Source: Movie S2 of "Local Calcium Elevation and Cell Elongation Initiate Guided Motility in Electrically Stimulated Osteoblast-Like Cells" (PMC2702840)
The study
The authors apply direct-current electric fields of different strengths to two bone-forming cell types, primary rat calvarial osteoblasts and the human osteosarcoma line SaOS-2. They follow cell shape, movement, cytoskeleton and intracellular calcium, with and without calcium ions.

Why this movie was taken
It is the long-term recording of SaOS-2 cells in a field of 5 V/cm, applied for 5 h; Movie S1 is the matching recording of calvarial cells. The cells are untransfected and unstained, sit in a channel slide at 37°C, and are filmed by differential interference contrast (DIC), so grey levels show relief and not a marker. There is one panel. The printed + (left) marks the anode side and − (right) the cathode side, so the field runs horizontally. A scale bar is at lower right, but its value is not clearly readable. No clock is printed; the frame interval is not given, and many frames are repeats.

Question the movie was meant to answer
What do the shape, orientation, edges and position of SaOS-2 cells do over hours in an electric field?

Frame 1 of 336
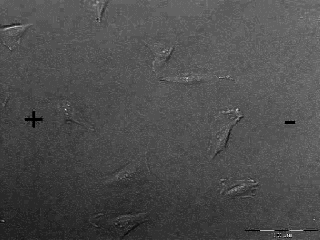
SaOS-2 cells are adherent, osteoblast-like tumour cells that crawl by pushing out actin-rich lamellipodia, anchoring them through integrin adhesions and pulling in the rear with actomyosin. Without an outside cue, each cell chooses its own front. The field supplies one: 5 V/cm is 0.5 mV/µm, so a cell 50 µm long along the field has roughly 25 mV across it. That should depolarise the membrane facing the cathode and hyperpolarise the membrane facing the anode. It may also drag charged surface proteins sideways and alter calcium entry unequally at the two ends. In other cell types such asymmetries bias protrusion and contraction, causing directed migration and often alignment across the field.

At this starting point the cells are well spread and sparse, so most can respond without neighbours blocking them. They do not lie across the field: a spindle in the upper middle runs along it with a thin process toward the cathode, its anodal end near a small triangular neighbour, and the lower cathode-side cell and the bottom cell also lie within about 20° of it. An angular cell nearer the cathode and the cell nearest the anode run obliquely across it. Tapered tips and concave edges suggest tension between adhesions. No common front faces either electrode, so this looks like an unpolarised population, although one frame cannot show movement or how long the field has been on.

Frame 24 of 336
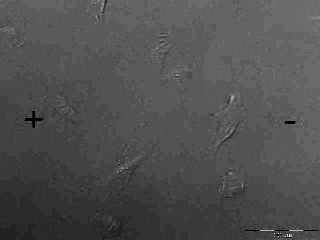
The SaOS-2 cells are withdrawing extensions that lay along the field and rebuilding their shape, with more loss at cathode-facing ends. The clearest case is the upper-middle spindle: its cathodal process pulls back first while its anodal end barely moves, then the shortened body spreads into a broad lamella. That lamella is hard to see now, perhaps only because contrast is poor. The lower cell nearest the cathode also draws in its cathodal edge and becomes taller across the field, and the bottom cell contracts from both ends. The angular cell keeps its oblique, tense cathode-side edge but widens toward the anode.

Probably actomyosin contraction and adhesion release dominate first, followed by Rac- and Arp2/3-driven actin spreading at less opposed edges. Lying across the field also reduces the voltage difference a cell experiences. Cell bodies shift only slightly toward the anode, which could reflect asymmetric retraction rather than sustained migration; alignment remains incomplete.

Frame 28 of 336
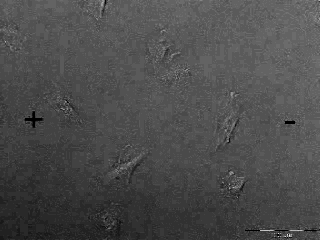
The angular cell near the cathode is turning from a broad, multi-cornered shape into a slimmer one lying more nearly across the field. Its anode-side corner is gone and its taut cathode-side edge stands steeper, while its two far tips stay almost in place. That pattern suggests side adhesions releasing while end adhesions hold, so actomyosin bundles between the ends can draw the cell straight. The earlier widening toward the anode was therefore temporary and not a stable front.

The cell below it is slightly more compact, with a steeper cathodal edge. The spindle-like cell in the lower middle remains oblique, showing that cells are not reorienting together. Around the upper-middle cell, a granular, spread region is visible again in the same place, so its earlier fading was probably poor contrast rather than retraction.

Cell bodies hardly move, so shape is changing faster than position. Ordinary protrusion–retraction cycling could still explain part of this without an unexposed control.

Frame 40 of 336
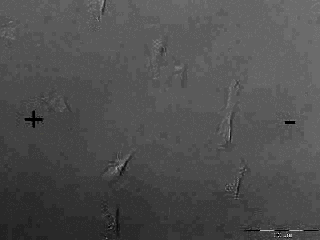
SaOS-2 cells are now elongating across the field one after another, which makes realignment more convincing than random shape cycling. The angular cell near the cathode finishes its turn: it first narrows, leaving a small curled remnant of edge by its lower tip, then lengthens at the opposite end until it stands nearly perpendicular. The compact cell below it ruffles at one end, then extends from there into a slender body. Side retraction with extension at the poles therefore occurs in both, probably through Rho-driven contraction of field-facing edges and actin growth where the field gradient is weakest.

The lower-middle cell loses side corners and steepens but stays oblique, while the bottom cell forms a straight cathode-facing edge. The cell near the anode instead spreads anodally. Bodies still share no clear drift.

In the upper middle, the granular cell is the former along-field spindle: it has lost its long axis and pulls into a short fan touching the tip of its triangular neighbour, the step that would free it to choose a new axis.

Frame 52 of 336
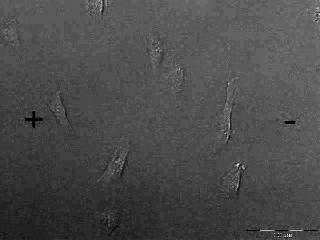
Alignment across the field is now the dominant response, including in cells that had lagged. The cell nearest the anode gives up its anodal spread, so that was not a stable leading edge. It first becomes a triangle with an anode-side corner, then loses the corner and ends as a steep, still slightly tilted spindle. The lower-middle cell lengthens and steepens more gradually. In the upper middle, the cell that began as the along-field spindle is now longer across the field than along it, beside its upright neighbour. That reversal of axis in one cell is the clearest sign that orientation is rebuilt and not just selected. Across the seven best-resolved cells the axes lie roughly 55–90° from the field.

The angular cell keeps its axis while its tips remodel and its curled lower remnant disappears, so alignment looks actively maintained. The lower cell nearest the cathode is less stable: it broadens toward the anode, then partly narrows again behind a straight cathodal edge, with small bleb-like bulges at its upper tip. Probably contractility holds the cathodal side while Rac-driven protrusion still tests the anodal side, although DIC shading can exaggerate one edge. The bodies still show no consistent drift, so orientation precedes any clear migration.

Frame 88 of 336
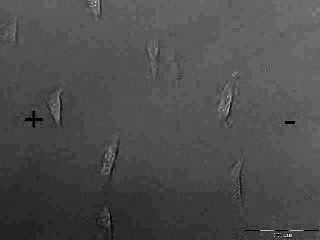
The SaOS-2 cells now hold a shared axis across the field but keep remodelling around it, so alignment behaves as a preferred state that cells leave and regain. By the end the seven best-resolved cells all lie within about 15° of perpendicular. The lower cell nearest the cathode withdraws its broad anodal side, then lengthens at both ends into a slender, almost perpendicular spindle, so that spread was also temporary. The lower-middle cell finally steepens as its two tips shift in opposite directions, and the bottom cell becomes a tapered body with a straight cathodal edge. The cell nearest the anode first tilts away, then straightens its cathodal edge again.

The angular cell extends a lower tail, then retracts it quickly, becoming shorter and wider with a bleb-like or ruffling upper tip. Probably end adhesions also turn over, while contractile actin bundles keep restoring the long axis.

Several bodies sit slightly closer to the anode, a first hint of drift, but narrowing on one side or stage movement could produce such small shifts.

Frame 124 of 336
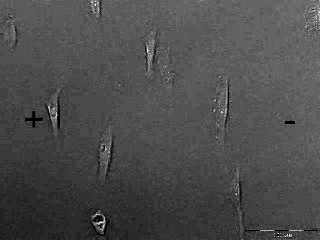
The SaOS-2 cells keep their axis across the field while a slow, uneven displacement toward the anode emerges. The lower-middle cell, the cell nearest the anode and the angular cell shift by less than a body width, the second upper-middle cell moves further, closing on its neighbour, and another cell enters from the cathodal side. The cell at the top border barely moves, so stage drift alone is unlikely.

The angular cell regains its length: it first broadens, then extends its lower pole, tries a ragged anodal lamella, narrows, and lengthens again behind a straight cathodal edge. The lower cathodal cell also spreads anodally and withdraws, while its upper tip retracts and its lower tail grows. Probably repeated Rac-driven anodal protrusion, followed by release of the contractile cathodal side, moves cells sideways in small steps.

The bottom cell ends compact with strong relief, after earlier partial rounding and respreading. This suggests adhesion loss or contraction; early mitosis or damage remains possible.

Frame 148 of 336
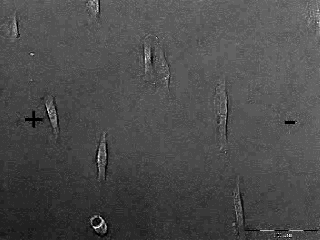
The SaOS-2 cells mainly tighten their existing alignment, narrowing far more than they travel. The lower-middle cell draws in its upper end and flanks, then settles as a nearly perpendicular spindle with a thick centre, its body only slightly nearer the anode. The angular cell narrows, leaves ragged remnants on its anodal flank and clears them, so that flank is retracting here, not leading. This weakens my step-by-step anodal crawling model; net drift remains small and uneven.

The cell nearest the anode shows the axis is not rigid: it pulls in its upper cathode-leaning tip and becomes a slim spindle tilted the opposite way. The lower cathodal cell also withdraws its upper tip while its body thickens and shifts along its long axis. Probably adhesions at the poles turn over while actomyosin keeps the sides narrow.

The bottom cell stays compact, its internal relief changing to a hollow crossed by a ridge. No daughters separate, so mitosis, vacuolation and injury all remain possible.

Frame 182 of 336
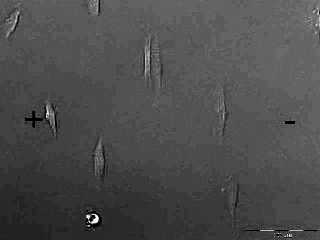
The SaOS-2 population keeps its axis across the field, but individual cells increasingly contract and the bottom cell now appears to be failing. That cell rounds up and shrinks, then bulges on its anodal side. Blebbing after detachment makes injury or apoptosis more likely than mitosis, though DIC alone cannot prove death.

Elsewhere, the second upper-middle cell withdraws its cathode-leaning end and straightens beside its neighbour, while both lengthen. The corner cell near the anode contracts into a compact shape, then re-extends with the opposite tilt, so it resets its axis by retraction and new extension rather than turning rigidly. The angular cell loses its lower tail, throws out brief protrusions on both flanks, and ends shorter and slimmer. The cell nearest the anode shortens with a late anodal bulge.

Probably high actomyosin tension is outpacing adhesion renewal. The lower-middle and lower cathodal cells edge anodally while the top-border cell stays put, so drift remains slight and uneven.

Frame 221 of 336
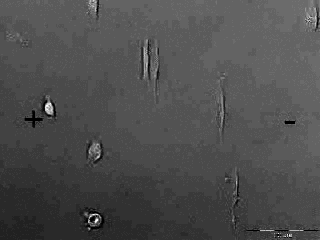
The population is splitting between cells that keep the cross-field spindle and cells that give it up by contracting. The lower-middle cell withdraws both poles, passing from spindle to lens to a short, ragged oval. The cell nearest the anode gathers into a thick, high-relief body first, and its lower tail retracts only later. Pole adhesions are probably failing under sustained actomyosin tension; rounding for mitosis or early injury could look similar. The bottom cell puts out a cluster of blebs, then persists as a ring-like body with fewer, so it looks detached and badly damaged, though death is unproven.

Other cells still remodel around the axis. The second upper-middle cell narrows and grows a lower tail, and the angular cell spreads raggedly toward the anode, then clears that flank and becomes slender again. The corner cell lengthens steeply, then snaps back within a few frames into a short, high-relief body and flattens again as a small triangle, ending too faint to outline. It therefore also loses its pole, but respreads at once instead of rounding.

The entering cell moves slightly inward behind a straight cathodal edge; overall drift remains small.

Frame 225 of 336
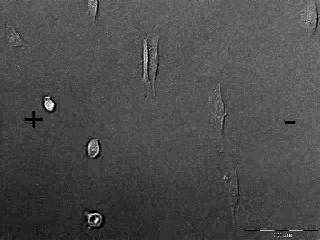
The contracting cells continue toward rounding while their spread neighbours push out thin lamellae toward the anode, so the population's split deepens. The lower-middle cell loses the pointed remnant of its upper pole and becomes a smaller, smooth, sharply bounded oval. The cell nearest the anode draws its upper neck down to a stub. Probably the last pole adhesions are releasing, letting cortical tension round each body. Neither cell shows the bottom cell's bleb cluster, so reversible contraction or mitotic entry remains as plausible as injury.

The angular cell first puts out a small anodal projection, then spreads that flank into a low lamella while its upper tip withdraws and its cathodal edge stays defined. The cell at the cathodal border also broadens anodally. Such spreading has been transient before, and net drift remains negligible.

The corner cell is again clearly outlined as a small, spread triangle, so it is still attached.

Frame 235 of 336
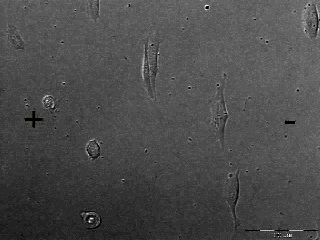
The contracted cells finish rounding while the spread spindles keep renewing their ends across the field. The cell nearest the anode absorbs its last neck stub and becomes a compact round body, while the lower-middle cell stays oval but develops small points at its poles. These may be retraction fibres still tethered to the substrate, or small blebs. An abrupt focus change at the end flattens the relief of all the rounded cells, so neither respreading nor lysis can be inferred. Scattered particles appear at the same moment over ground that was almost clear until then; the chamber may have been disturbed or debris washed in, though the new focal plane could also reveal them.

Of the upper-middle pair, the anodal cell turns its blunt lower end into a taper reaching its neighbour's tip; contact with that neighbour may help guide it. The angular cell re-extends its upper pole while keeping its anodal lamella and a pointed cathodal corner, probably an adhesion under tension. The lower cathodal cell remains a spindle. The bottom cell stays ring-like, with a pointed flap on its anodal side, and shows no recovery. Net drift remains negligible.

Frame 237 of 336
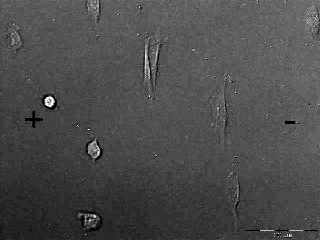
The SaOS-2 cells essentially hold their state here: rounded cells stay rounded, and the spread ones keep their axis across the field. A focus change accounts for most of the new contrast, so the intense brightness and dark rim of the cell nearest the anode confirm a thick, compact body but not sudden condensation or death. The scattered particles remain although cell relief is back, so they have probably newly arrived and can now be mistaken for cell fragments.

The lower-middle cell shows a short tapered stub at its upper pole and a smaller point below, with a few loose particles just beyond the stub. The stub favours a tether over a bleb: probably the last adhesions still hold along the old long axis, leaving a path for respreading, though regrowth from the upper pole is also possible. The bottom cell looks solid and granular with its flap still present, so its earlier ring-like appearance was at least partly optical; it still shows no recovery.

The angular cell keeps its grainy anodal lamella behind a straight cathodal edge, its pointed corner no longer evident. The upper-middle pair remains aligned, and no body moves appreciably toward either electrode.

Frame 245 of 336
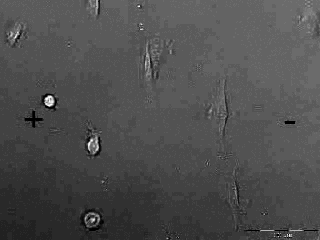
The lower-middle SaOS-2 cell stays rounded, and the ragged, forked material that gathers at its upper pole is not good evidence of respreading. Bright grains like the particles already lying beyond that pole cluster above the stub, then touch the body, while the body edges slightly along its old long axis and its lower point shortens. Debris caught on residual tethers explains this at least as well as actin protrusion or blebbing.

The bottom cell pulls in its anodal flap abruptly and becomes a round body with a ring and internal ridge. The ring therefore seems to be real structure at least in part, but without respreading this is not recovery. The cell nearest the anode stays round.

The angular cell regains a pointed cathodal corner and ends with a ragged anodal projection, continuing its protrusion–retraction cycling. The corner cell narrows, then widens around an oblique ridge. The upper-middle pair appears shorter, but lost fine detail may hide thin ends; a few fragments beside its cathodal member could be a thin edge or more particles. No clear drift appears.

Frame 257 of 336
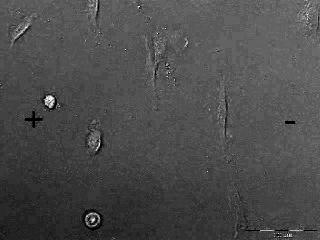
The lower-middle SaOS-2 cell is now respreading, the best evidence so far that contraction is reversible. The grains at its upper pole clear first, leaving a compact oval. The cell then flattens into a broader, grainier body and finally pushes a rounded, thin protrusion from its upper pole. Probably new adhesions let actin spread along the old cross-field axis, although a large bleb is possible. The cell nearest the anode and the bottom cell stay round.

The angular cell turns its anodal projection into a broad lamella, then quickly clears it and becomes a slim spindle, leaving a small ruffle, remnant or trapped particle at its lower tip. The cathodal cell of the upper-middle pair does the opposite of the usual pattern: it throws a broad, thin sheet toward the cathode, whose curved rim moves outward by about half a body width while the cell body stays beside its neighbour. Protrusion is therefore not confined to anodal flanks. The corner cell re-elongates obliquely, while the lower cathodal cell withdraws its upper tip and shifts along its own axis. Net drift toward either electrode remains negligible.

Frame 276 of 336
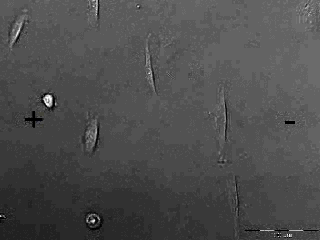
The SaOS-2 cells that still adhere renew their cross-field axis, and the lower-middle cell recovers most convincingly. Its rounded upper protrusion merges into the body, which lengthens and narrows into a lens with a ragged upper taper and a smooth cathodal edge. Being incorporated rather than collapsing like a bleb, the protrusion probably formed new adhesions that let contractile actin reshape the body. This cell also sits slightly nearer the anode, though neighbours show no common drift.

The corner cell shortens, then re-extends more steeply, while the lower cathodal cell straightens into a slim spindle. The angular cell withdraws its lower tip to a small knob, then regrows that pole into a flared foot, perhaps a spreading adhesion site, though loose particles collect there too. The anodal cell of the upper-middle pair stays slender. Its neighbour's cathodal rim moves farther out and thins to a strand with a small tip while the body flattens to faint outlines; this fits extreme spreading toward the cathode, but lost detail at the end means neither retraction nor detachment can be claimed.

The cell nearest the anode and the bottom cell remain round, so recovery is selective.

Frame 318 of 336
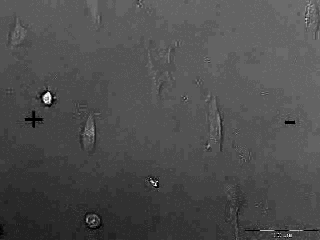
The adherent SaOS-2 cells keep remodelling rather than settling, and several trade the slim spindle for a flatter form. The anodal upper-middle cell shifts lower beside its neighbour, then spreads at its lower end. The neighbour no longer shows its far cathodal strand and becomes a broad body beside its partner, behind a steep cathodal edge, so it had not detached and its cathodal excursion did not become migration. The corner cell first lengthens obliquely, then bulges toward the cathode and shortens into a triangle.

The lower cathodal cell extends its upper pole, then kinks and flattens there into a grainy patch above a persistent tail. The angular cell loses its flared foot and becomes shorter and broader, its centre moving anodally by about a third of its width. Probably pole adhesions release while actin spreading resumes along the sides.

The lower-middle cell keeps its recovery as a smoother, tapered lens, with loose particles still collected beyond its upper pole.

A loose refractile body travels toward the cathode, opposite to the angular cell's shift, so flow probably does not drive that shift. The two rounded cells do not respread.

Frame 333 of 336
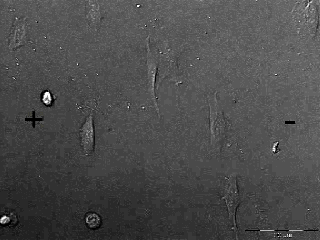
The adherent SaOS-2 cells end near the close of the recording still orienting across the field while their flanks stay active. The lower-middle cell sharpens and straightens its cathodal edge, pushes out a ragged anodal projection, then fills it in as a broader flank, consistent with contractile cables holding one side while Rac-driven actin spreads the other. The cell at the cathodal border also shows a broad anodal lamella.

The angular cell does the opposite: it spreads thinly toward the cathode, regaining some of its recent anodal shift, so I would not count that shift as sustained migration. The anodal upper-middle cell draws out into a long spindle beside its now very flat neighbour. The lower cathodal cell refills the flattened region above its kink with a broad, grainy body that has small spikes on its anodal flank and tapers into the old tail.

The loose body moves on toward the cathode, perhaps carried by electroosmotic flow, and a lobed, refractile body enters at the lower anodal border. The two rounded cells do not recover. Orientation is the robust response in this interval; no directed movement can be claimed from it alone.

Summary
SaOS-2 cells probably read the field as a voltage difference across the body, then use actomyosin contraction, adhesion turnover and actin protrusion to reshape. If the 336 frames cover the 5 h evenly, one frame is about 0.9 min; repeats are spread evenly, but no clock confirms this.

At frame 1 the cells had mixed axes, several close to the field direction. By frames 24–52 they had withdrawn field-facing extensions and lengthened across the field, including the spindle that had lain along it. From 52 to about 182 they narrowed and kept this axis while repeatedly losing and rebuilding poles and flanks. By frame 221 three cells had contracted strongly. Loose particles appear at frame 235 with a focus change and persist, so the chamber may have been disturbed. The bottom cell and the cell nearest the anode stayed rounded to frame 333, while the lower-middle cell respread from about 249–257 and regained its cross-field taper. Late spread cells became flatter but largely kept the axis.

Shifts within single intervals were mostly well under a body width, but they add up: compared with frame 1, several bodies at frame 333 are clearly nearer the anode.

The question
The movie answers clearly for shape and orientation: the median axis of seven cells goes from about 20° off the field at the start to 67° at frame 52 and over 80° at frame 88, perhaps 80 min in, and most adherent cells remain steep at 333. It answers partly for edges: many show a straight cathodal edge and a broader or ragged anodal flank (52, 249, 333), but sides sometimes reverse, as when the cathodal upper-middle cell throws a thin sheet toward the cathode (247–273), and DIC shading can exaggerate one edge.

It answers partly for position. The lower-middle cell moves about one and a half body widths toward the anode, fairly steadily; the angular and lower cathodal cells move less than half a width, and the corner cell ends slightly cathodal. Along the perpendicular axis cells move both ways, the lower-middle cell by most of its length. A particle that stays almost fixed from 235 onward argues against late stage drift. This fits slow, uneven anodal migration, but there is no no-field control. Primary human osteoblasts elsewhere also migrated to the anode in DC fields, about 6 µm/h against 4 µm/h unstimulated (PMC6920109). Calvarial cells in the companion 5 h recording also lie across the field.

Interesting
1. Strong rounding occurs in three cells in the anodal half. It could reflect local chemistry, excessive contractility or chance; low confidence with so few cells. Map rounding across the channel, reverse polarity, measure pH and add viability and mitosis markers.

2. The lower-middle cell respreads along its former axis (249–333). Residual adhesions may preserve an orientation memory, or the continuing field may impose the axis again. Recovery is fairly certain, its mechanism is not; debris at its upper pole confuses the first steps. Image paxillin and actin, and switch off or rotate the field while cells are rounded.

3. Taut cathodal edges and active anodal flanks suggest contraction and protrusion are separated across each cell's short axis, letting a spindle creep sideways. Moderate confidence in the asymmetry, low in the mechanism. Image Rac, RhoA and myosin activity together with calcium, reverse the field, rotate the DIC shear axis and inhibit ROCK or Arp2/3. Flow at the same speed without a field would test the role of fluid movement; the late loose body travels cathodally, opposite to the cells' net shift.

